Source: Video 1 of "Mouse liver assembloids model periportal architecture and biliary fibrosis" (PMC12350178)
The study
The authors grow adult mouse hepatocytes in Matrigel as 3D organoids (HepOrgs), and later combine them with bile duct cells and portal mesenchyme. HepOrgs come in two shapes: smooth spheres ("ball") and folded, coarse-surfaced ones ("bubbly/grape-like"). They test how each handles fluorescent compounds used to probe bile transport.

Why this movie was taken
It is the bubbly-shape half of a pair; the next video shows a ball-shape HepOrg. A passage 2 HepOrg was treated with 5-CFDA, a dye precursor that becomes fluorescent once cells cleave it. Only the dye channel is shown, as a maximum-intensity projection of live light-sheet imaging, in false colour (Royal scale: blue low, through green, yellow and red, to white high). Methods say the dye (5 µM) was added one frame after imaging began. The printed clock runs from 30 to 690 min, probably about 15 min per frame. Scale bar 50 µm. The shape comes from the caption; no label in the frames confirms it or names any object.

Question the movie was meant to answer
Does 5-CFDA signal change in a bubbly-shape HepOrg over time, and if so, when and where?

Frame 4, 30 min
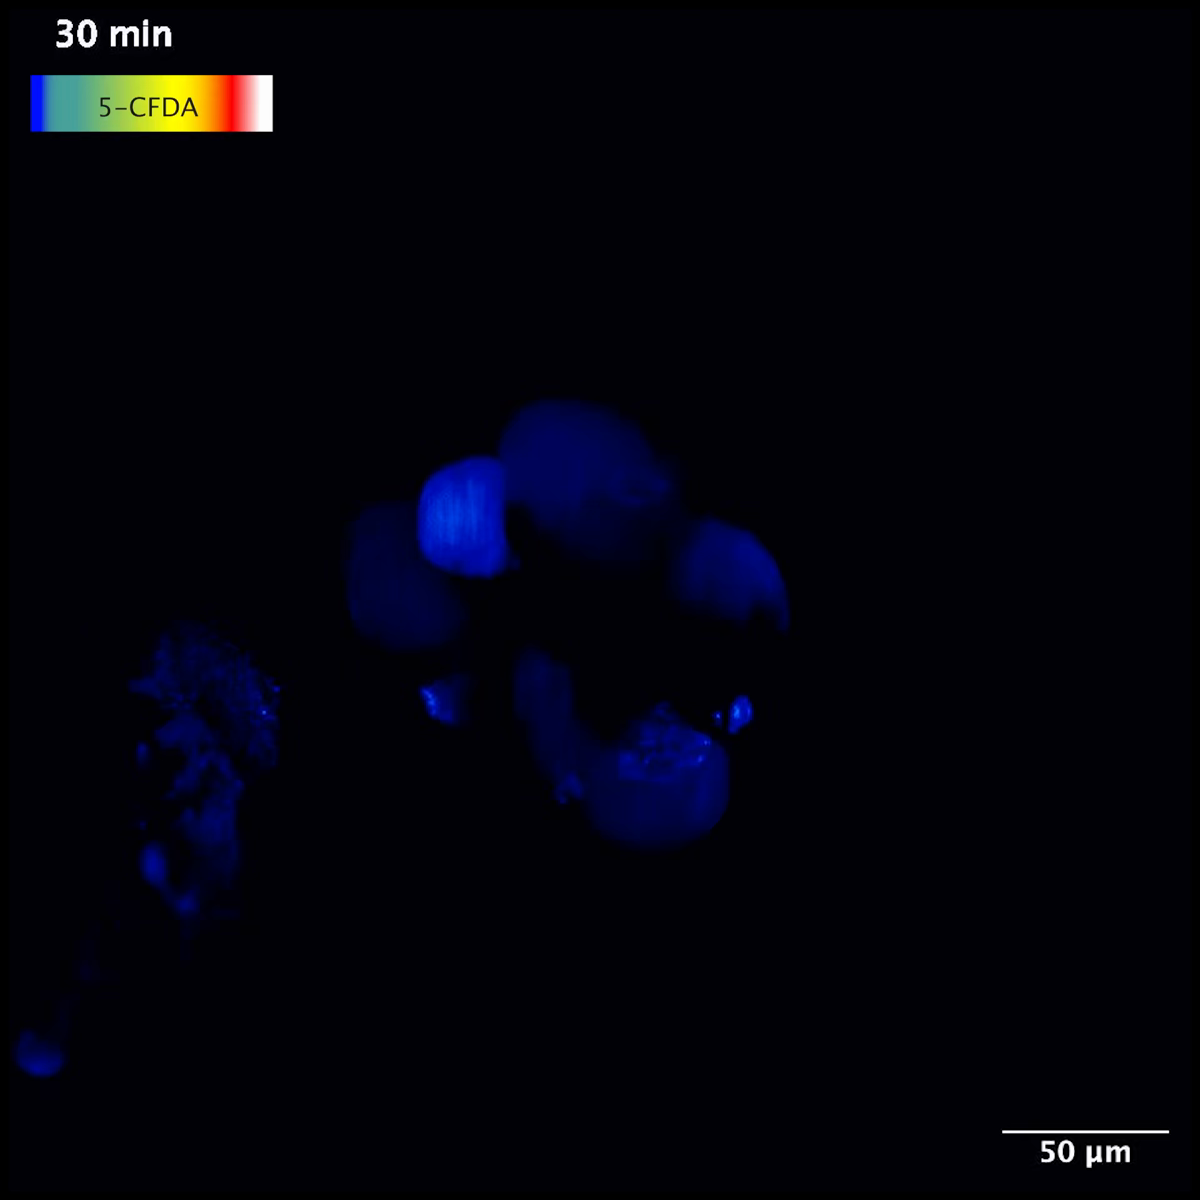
The system is a cluster of adult mouse hepatocytes grown in Matrigel. In liver, each hepatocyte has a basal side facing blood and apical patches that it shares with its neighbours, where tight junctions seal narrow bile canaliculi. 5-CFDA probes this polarity: the membrane-permeant, non-fluorescent precursor enters cells, esterases cleave it, and the more highly charged fluorescent product, carboxyfluorescein, leaves slowly unless transporters export it. From other work, hepatocytes expel its close relative carboxy-dichlorofluorescein through both apical MRP2 and basolateral MRP3 (PMC8147027). Signal therefore reports the balance of entry, cleavage, export and retention.

The organoid is dark at 0 min, when no dye had been added, so the signal that follows is dye product rather than autofluorescence. One rounded compartment about 25–35 µm across leads: it is the first large part to light up, at 15 min, and by 30 min it still outshines larger, dim neighbours up to about 50 µm wide, arranged around a dark middle. Its cells may take up or cleave the dye faster, or it may simply be thicker. The smooth, even fill could be cytoplasm of hepatocytes or fluid in enclosed lumens; without a membrane marker, and with depth flattened, I cannot decide. No fine canalicular network is evident. Small bright specks at the edges and a ragged, patchy mass beside the organoid are probably damaged cells or debris, whose signal need not reflect transport.

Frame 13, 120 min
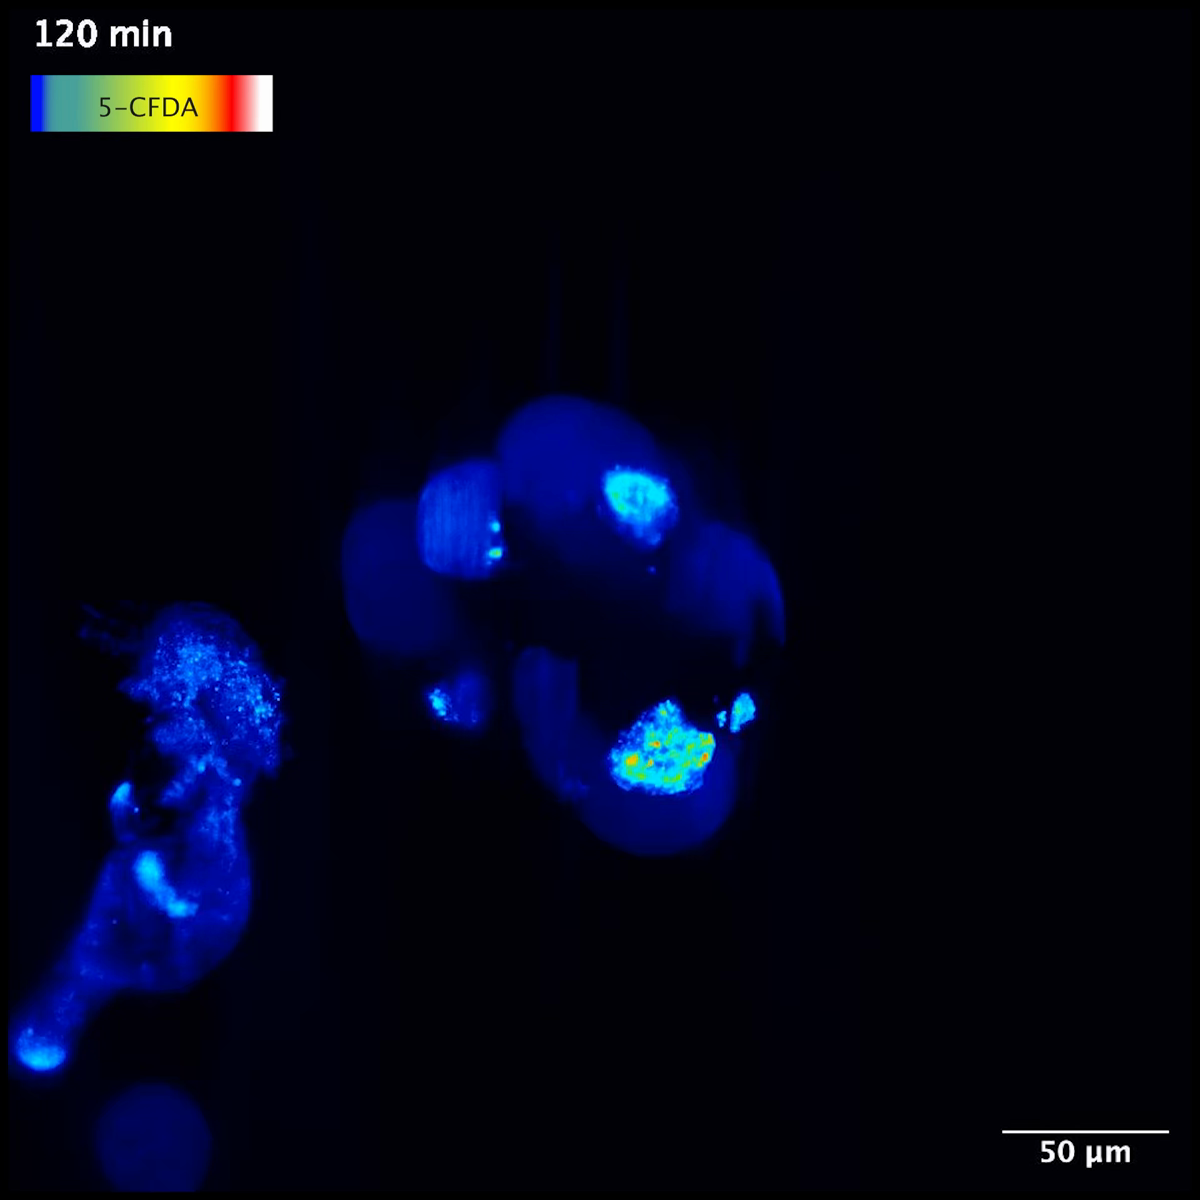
The organoid has moved from filling everywhere to a split: its smooth lobes take up and cleave the dye, then lose product, while small granular sites keep gaining it. The lobes brighten by 60 min, most strongly in the compartment that led at 30 min, then fade through 120 min. Meanwhile a patch about 30 µm wide on the lower lobe, faintly visible at 30 min, climbs steadily to the highest signal, a smaller one on the upper lobe follows, and spots grow along the leading compartment's inward edge.

Bleaching alone would not spare the patches. Export from cytoplasm into apical pockets, probably through MRP2, fits, but so do leakage from the lobes and separate trapping in vesicles or damaged cells. The clumpy texture keeps the last option open.

The neighbouring mass now fills in as a continuous, tapering body, so my calling it debris was premature; it may include dye-retaining cells.

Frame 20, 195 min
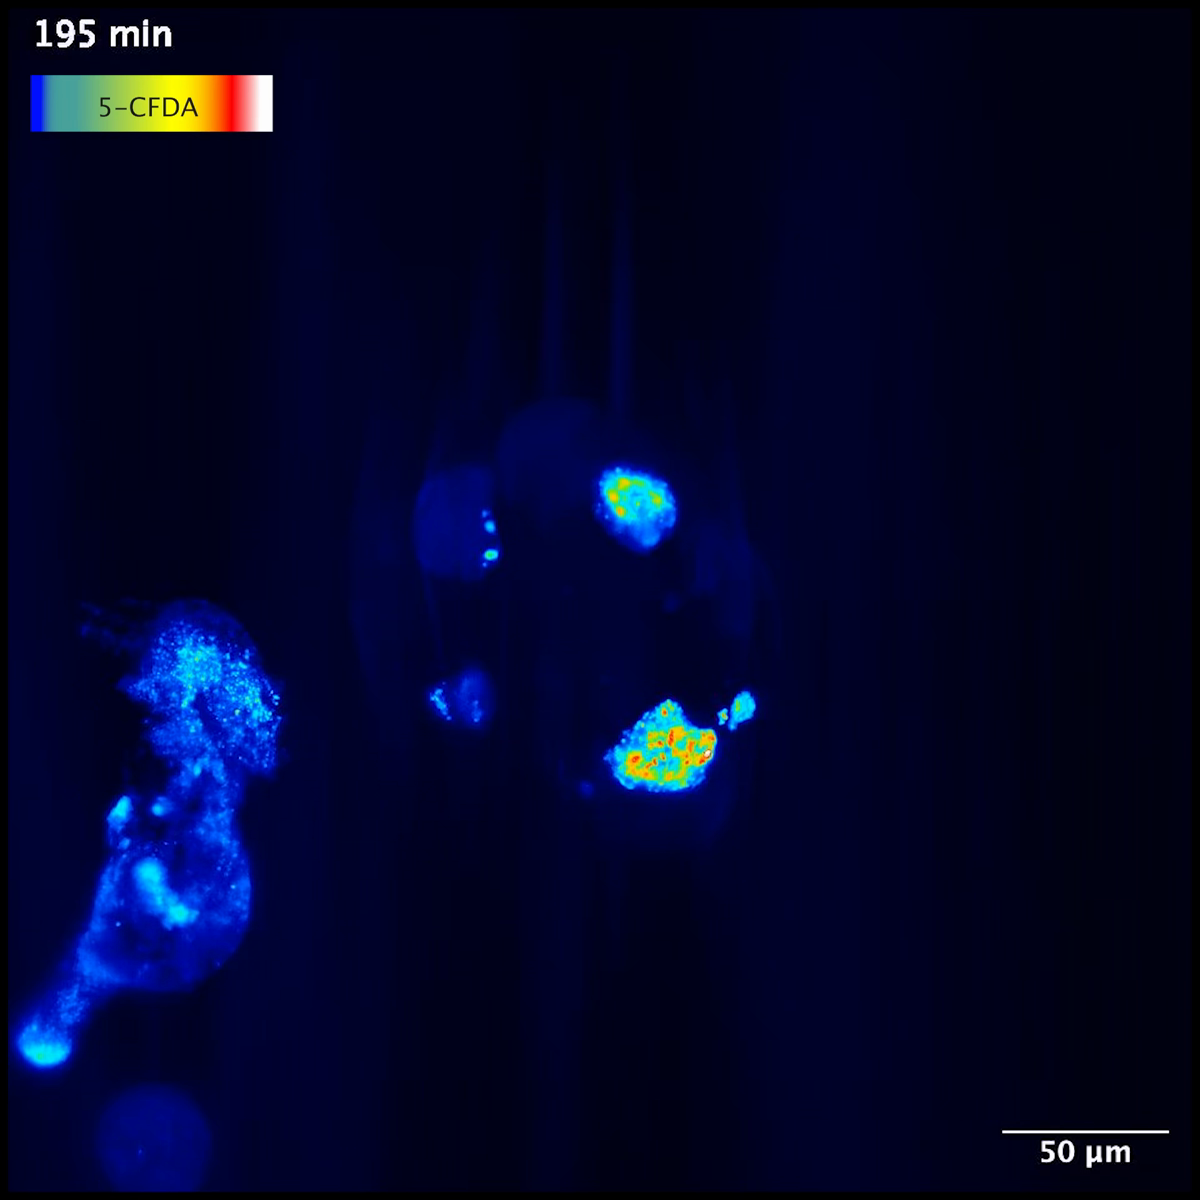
The organoid's smooth lobes have now lost most of their carboxyfluorescein, fading steadily almost to background, while the granular patches on the lower and upper lobes keep gaining it, the lower one reaching the top of the scale at a few points. Bleaching is an even weaker explanation now, because a separate rounded body in the same field holds its dim signal.

The patches brighten within nearly fixed outlines, and their hot points stay put. Dye in one open lumen would mix within seconds to minutes, so the product is probably bound or held in many small compartments: vesicles, damaged-cell remnants or perhaps tightly folded apical pockets.

Lobes with no visible patch fade too, and the leading compartment empties while its edge spots gain little. Direct transfer into bright sites therefore cannot account for all the loss; export or leakage to the medium probably contributes. The slight background rise is compatible with that, but scatter or dye hydrolysis outside cells could also cause it. The neighbouring mass brightens modestly, so retention there continues.

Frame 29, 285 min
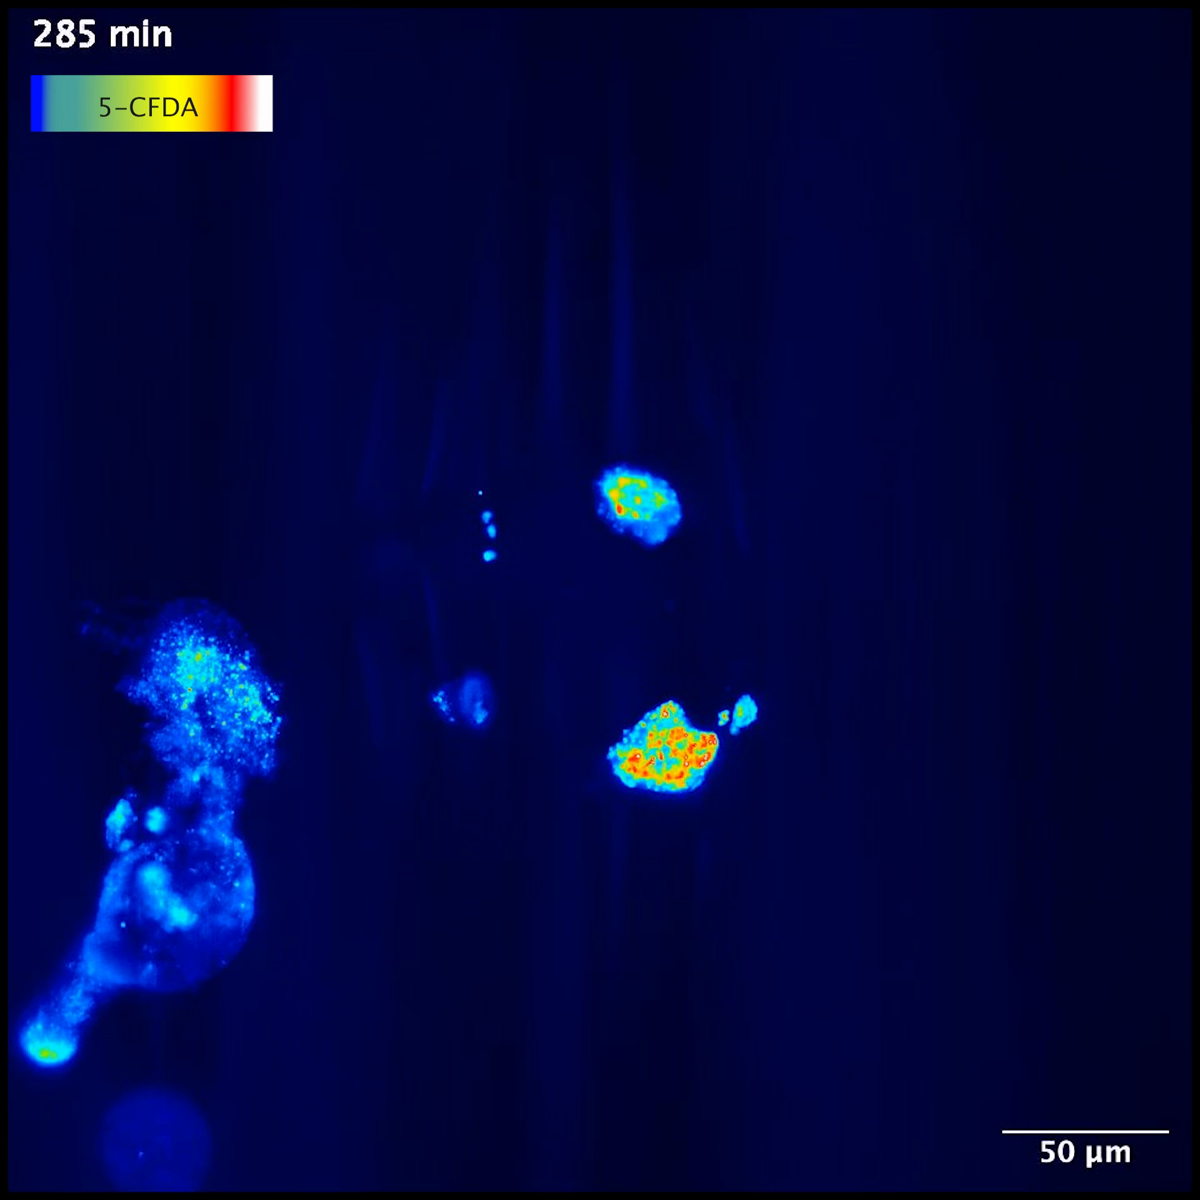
The organoid is still redistributing carboxyfluorescein, but more slowly. The smooth lobes finish emptying: the last outlines, including that of the compartment that led early on, merge with the background by about 240-255 min. The lower granular patch keeps gaining, as material around its hot grains brightens and its hottest area nearly doubles inside a fixed outline. The upper patch is almost level and only adds a few hotter points.

This slowing as the lobes run out would fit lobes feeding the patches, but it fits equally well with less precursor remaining or binding sites filling up. Precursor is probably not exhausted, because the neighbouring body still brightens, most clearly at its tapered tip. The patches' persistence does show that they release product far more slowly than the lobes did.

Three small spots along the leading compartment's inward edge stay lit after the compartment behind them has emptied, so they hold product separately from it, perhaps in sealed apical pockets, vesicles or blebs.

The dark middle gains no signal beyond the general background rise, so I see no evidence of export into a shared central lumen. Loss outward remains likelier, though lobes with leaky membranes would look the same.

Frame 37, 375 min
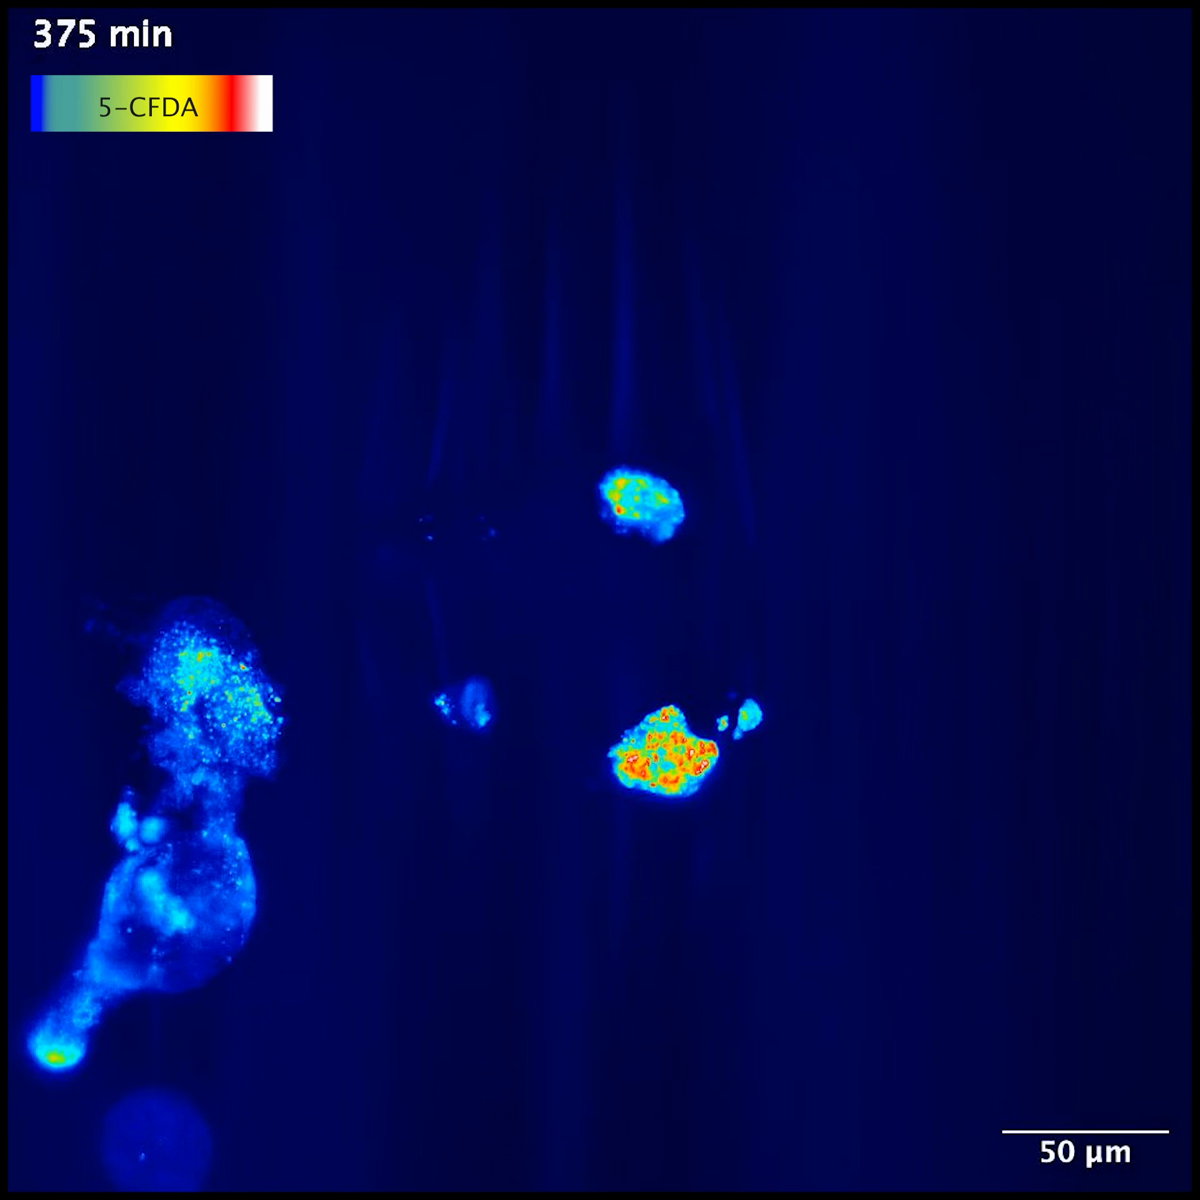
The organoid's large granular patches go on holding carboxyfluorescein, but the small bright spots on the inward edge of the compartment that led early on lose theirs, so these spots are not lasting sinks. Two of the three, including the largest, vanish together between 285 and 300 min, and the third fades gradually to a faint speck by 375 min. A pinpoint 1–2 µm across beside them flares to the top of the scale at about 315 min and is gone by 360 min; it could be a drifting fragment.

The abrupt loss of two spots within a single time interval suggests small closed compartments opening or detaching, such as vesicles, blebs or sealed apical pockets, whereas the third spot's slow fade looks more like leakage. Bleaching would not pick them out while the patches stay bright, and the patches do not move at 300 min, so the whole organoid did not shift. Local movement of the spots out of the imaged volume remains possible.

The lower patch creeps up slightly and the upper one is nearly level, so gain and loss are now close to balanced there. The emptied lobes do not refill, so any remaining precursor gives no net accumulation in them. The neighbouring body still brightens a little, at its granular end and tapered tip, so it probably keeps cleaving or trapping dye.

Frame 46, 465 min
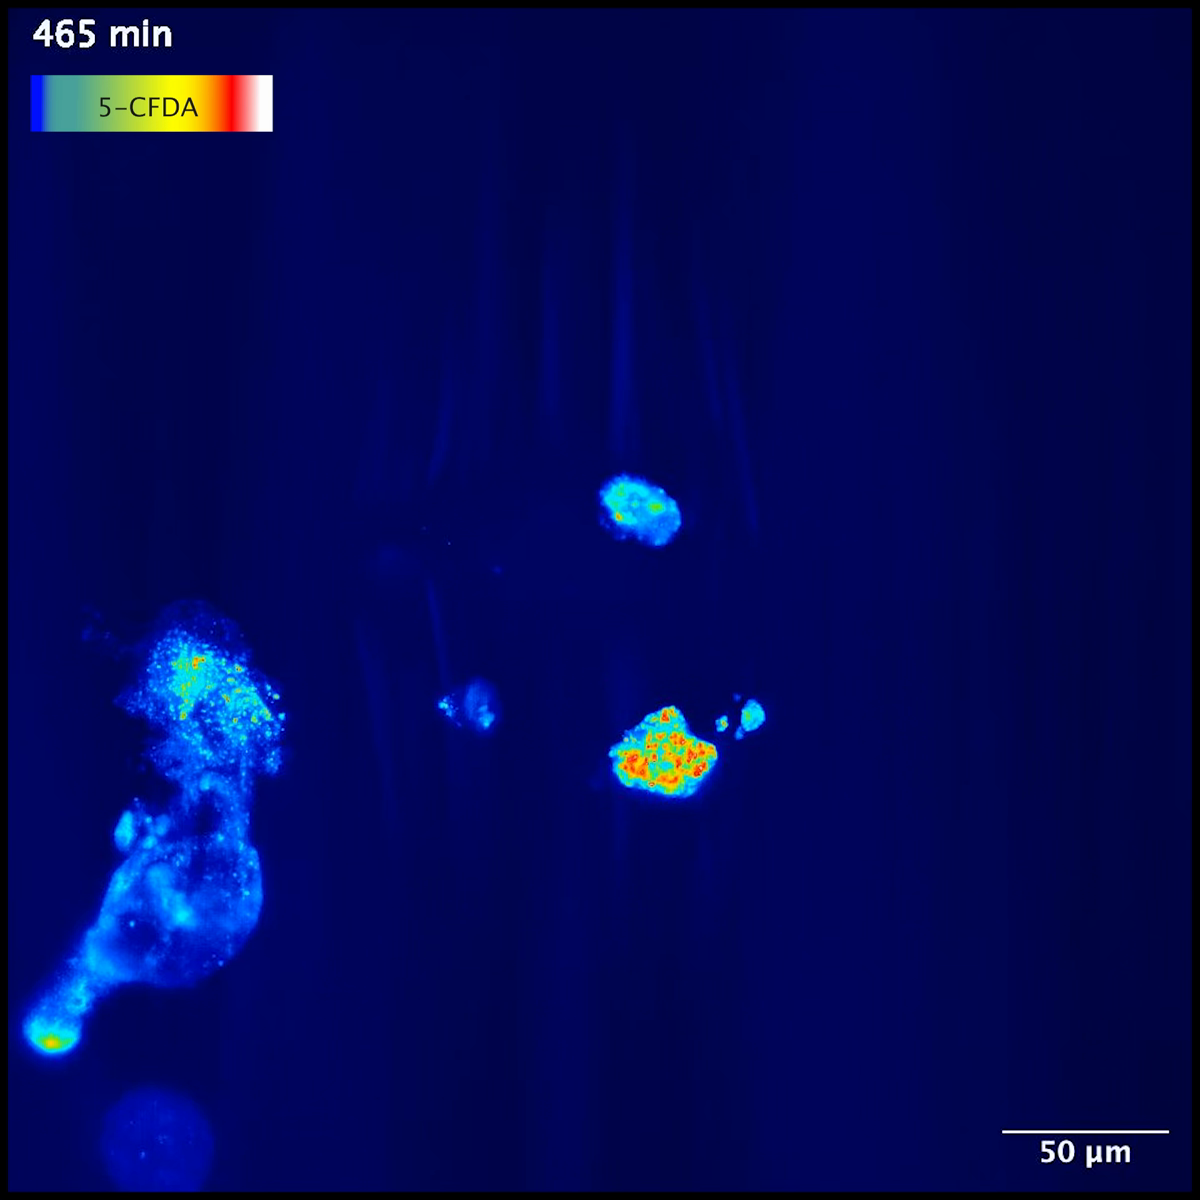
The organoid's two large granular patches now part ways: the lower one passes its peak near 375 min and loses only a little carboxyfluorescein, staying near the top of the scale, while the upper one slips into clear net loss, its hotter points fading mostly after 405 min. Bleaching may contribute, but it would have to act unequally. Slow leakage from the upper patch's compartments, no longer matched by fresh supply, is more likely, although this patch also shifts about 2 µm toward the lower one, so a change in depth or orientation could account for some of the dimming. The last specks along the inward edge of the compartment that led early on have nearly gone, and the lobes stay empty.

The neighbouring body still gains product in its granular end, where individual grains grow brighter, so some cleavage or trapping probably persists there. It also reshapes: its tapered tip pulls back about 4–5 µm toward the main body, mostly between 375 and 420 min, while the dim round body nearby stays put, and part of the bleb-like cluster at its neck fades. Living cells moving could do this, as could passive relaxation in the gel, so the motion alone does not prove viability.

